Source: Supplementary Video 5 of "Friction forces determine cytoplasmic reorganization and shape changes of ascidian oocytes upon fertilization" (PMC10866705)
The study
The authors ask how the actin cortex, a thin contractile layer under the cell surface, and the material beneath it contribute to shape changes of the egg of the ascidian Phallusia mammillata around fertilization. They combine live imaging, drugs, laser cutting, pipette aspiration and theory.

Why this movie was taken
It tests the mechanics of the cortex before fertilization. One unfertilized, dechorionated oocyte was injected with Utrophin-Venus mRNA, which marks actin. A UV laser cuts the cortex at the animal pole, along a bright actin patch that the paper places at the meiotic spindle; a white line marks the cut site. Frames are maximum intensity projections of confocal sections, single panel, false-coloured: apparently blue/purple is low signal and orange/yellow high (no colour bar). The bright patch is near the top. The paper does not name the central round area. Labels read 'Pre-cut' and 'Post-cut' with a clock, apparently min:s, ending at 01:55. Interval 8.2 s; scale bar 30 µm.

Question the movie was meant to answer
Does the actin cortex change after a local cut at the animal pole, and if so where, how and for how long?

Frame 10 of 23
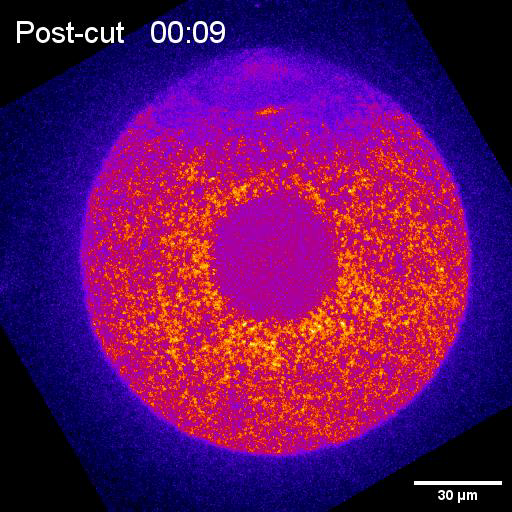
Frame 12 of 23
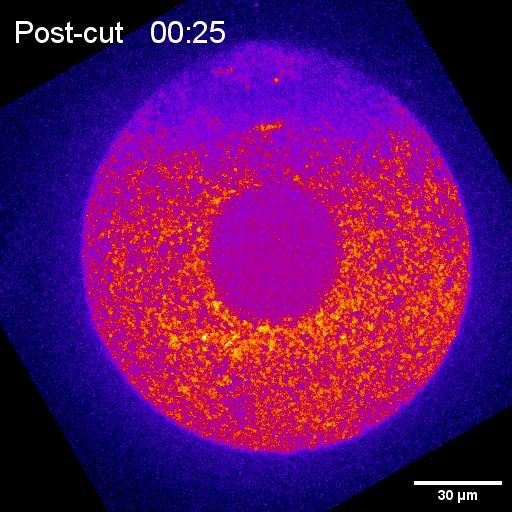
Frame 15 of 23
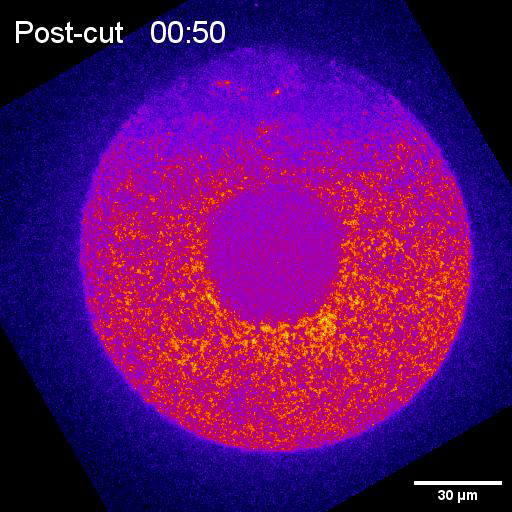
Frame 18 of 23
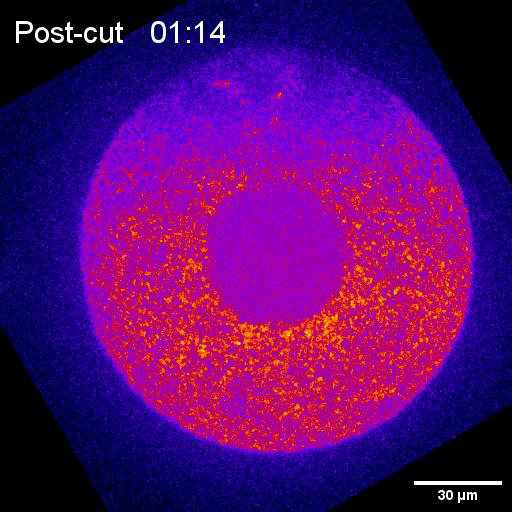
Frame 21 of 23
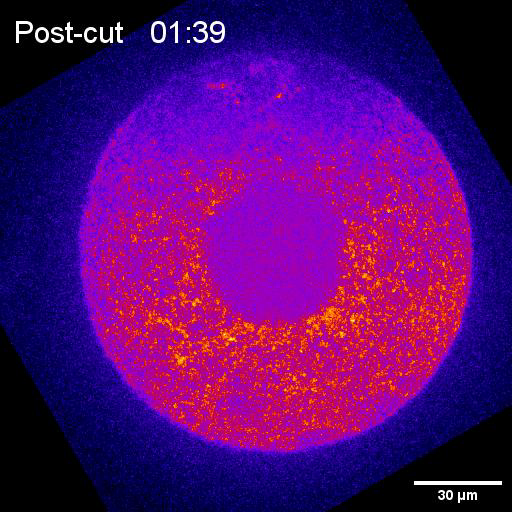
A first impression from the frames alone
The two long-lived cap foci sit close to where the laser line ended. Seen in the frames: two discrete Utrophin-Venus foci appear by 17 s. They lie roughly 15-19 µm apart, close to the roughly 18 µm cut length. By 50 s they have come back to within about 2-3 µm of the two ends of the drawn line, after being carried outward with the bulge. They stay there to 115 s while the actin sheet and streak move away vegetally. Inference: the foci may not be random fragments. They could be anchoring points or wound-induced actin plugs at the cut ends, or the torn halves of the spindle-associated patch still tied to structures beneath the membrane. Laser-damage scars with non-specific fluorescence are also possible. Any of these would show that something under the cortex did not travel with it. The notes treated the foci as unexplained.

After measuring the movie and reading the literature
Bright actin dots left near a laser cut
In the one cut sea-squirt egg shown, a few small actin-probe spots stay on the cleared surface near the laser cut and move with its bulge, but their match to the two ends of the cut is loose, untested in repeats, and worsens on one side.

The cortex of one egg was cut through a bright actin patch at its top. The sheet below drew back and the pole bulged. The first reader noticed two actin spots left near the ends of the drawn cut and suggested that something beneath was holding them.

What could not be tested comes first: no other movie shows an actin cut, and there is no soluble dye or second probe. Everything below rests on one egg.

The spots are real. They are present in 13 of 13 frames from 11 to 23, about ten times above local noise. Pasted into the pre-cut frames they would be detected in 84-100% of trials, so they were probably not there before, unless inside the patch. But they are not a clean pair. The left one is a doublet, and the cap holds 4-6 peaks in frames 15-23.

The match to the cut ends is loose. The right spot stays 1.9-4.4 µm from its end. The inner left spot starts at 6.6 µm, comes to 2.5 and ends at 4.1; the outer left ends at 7.6. Correcting for egg movement improves the match if the outline is used and worsens it, to 6.2 µm, if the central disc is used. Chance gives such a fit in 0.3-1% of draws for two spots but 2-9% for four or five, and 8 of 36 line angles fit frame 15. The real cut was 3-4 lines of 15 µm.

Nothing shows an anchor beneath. The spots go down with the bulge (correlation 0.95-0.96), though they travel further than its top. My best guess, about 45%, is leftover cortex or patch fragments on the pole-side surface. New actin and laser debris, about 20% each, remain open: the left spot brightens 1.58-fold (trend p = 0.09), the right does not, and no ring forms as in Drosophila wounds. An uncut, centrifuged egg in the same paper also keeps bright puncta in its cleared cap; another fertilized egg does not.

The paper already plots the right spot without naming it: a kymograph rebuilt from the movie gives the same upper line, beside the label 'AP recoil'. Its text mentions neither spots nor cut ends. By eye, its image labelled 1.4 s matches the movie frame labelled 17 s, and its 3 s bar spans nearly four movie intervals, so the duration is uncertain about tenfold.

What remains is a weak hint. Cuts of other lengths and angles, beside a soluble dye, would settle it.

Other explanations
1. New actin assembled at the wound (about 20%). For: delayed appearance, left signal 1.58-fold up. Against: trend p = 0.09, right unchanged (1.05-fold), no ring; Drosophila embryo wounds build a ring and halo at about 60 s (PMC10036328).

2. Laser scars or non-specific fluorescent debris (about 20%). For: only after the cut, near the line, right one steady. Against: none bright in frame 10; scars might be expected along the whole line; the myoplasm cut in Video 6 leaves a dark slit without bright ends, but in another dye channel and at the other pole. Not excluded.

3. Anchors at the cut ends, tied to something beneath (about 8%). For: chance fit about 0.3-1% for two spots; outline registration gives 1.1-3.0 µm in frames 15-23. Against: 2-9% for four or five spots, and 4-6 peaks are present; disc registration gives up to 6.2 µm; other line angles fit as well; outer left spot ends 7.6 µm away; the spots move with the bulge; Methods report 3-4 cut lines of 15 µm, so the single drawn line is a guide.

4. Pre-existing puncta, unmasked or brought into the imaged stack (about 7%). Masking mostly excluded by the paste test, except under the patch; arrival from outside the stack is not excluded.

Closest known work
Nearest, opened: PMC10866705 (source). Same egg; right focus plotted unremarked in Fig. 3a'; its Video 9 shows puncta left in an actin-poor cap without laser. Left as new: only the observation that two of the spots lie near the ends of the drawn line, which is weak.
PMC10036328 (opened, passages): laser-wounded Drosophila embryo; actin builds a ring and halo at about 60 s. Same: actin at a single-cell laser wound. Differs: continuous ring, not isolated spots.
PMC6636100 (opened, passages): HeLa laser wounds, mostly uniform late F-actin enrichment. Differs: no end foci.
PMC9497110 (not opened, search text only): review of actin rings in cell wound repair.
PMC3832532 (not opened, search text only): starfish animal-pole tension and surface actin in meiosis.
None of the titles and openings returned by 8 searches describes actin foci at the ends of a cortical cut; older or closed papers were not reachable.

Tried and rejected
Repeated frames: 4-9 copy frame 3; post-cut frames are all distinct. Drift: outline fit shifts the line by up to about 5 px, the dark disc by up to about 9 px, in different directions, so end distances are uncertain by roughly 2-4 µm. The edge-by-angle profile was unstable at the pole and not used; a column threshold gave a usable bulge top. Masking: mostly rejected by the paste test. 'No growth' was my first reading; it holds for the right focus but not clearly for the left. A centred 15 µm line, as in Methods, fits the right (1.1-2.5 µm) but not the left (4.0-6.5 µm). Video 10 has one bright spot in uncut actin, not at the pole and not used as support. In Video 9 the count of puncta above 8 times noise rises from 2 to 11-12 as the sheet leaves; noise falls and the egg turns, so part of that rise is detectability.

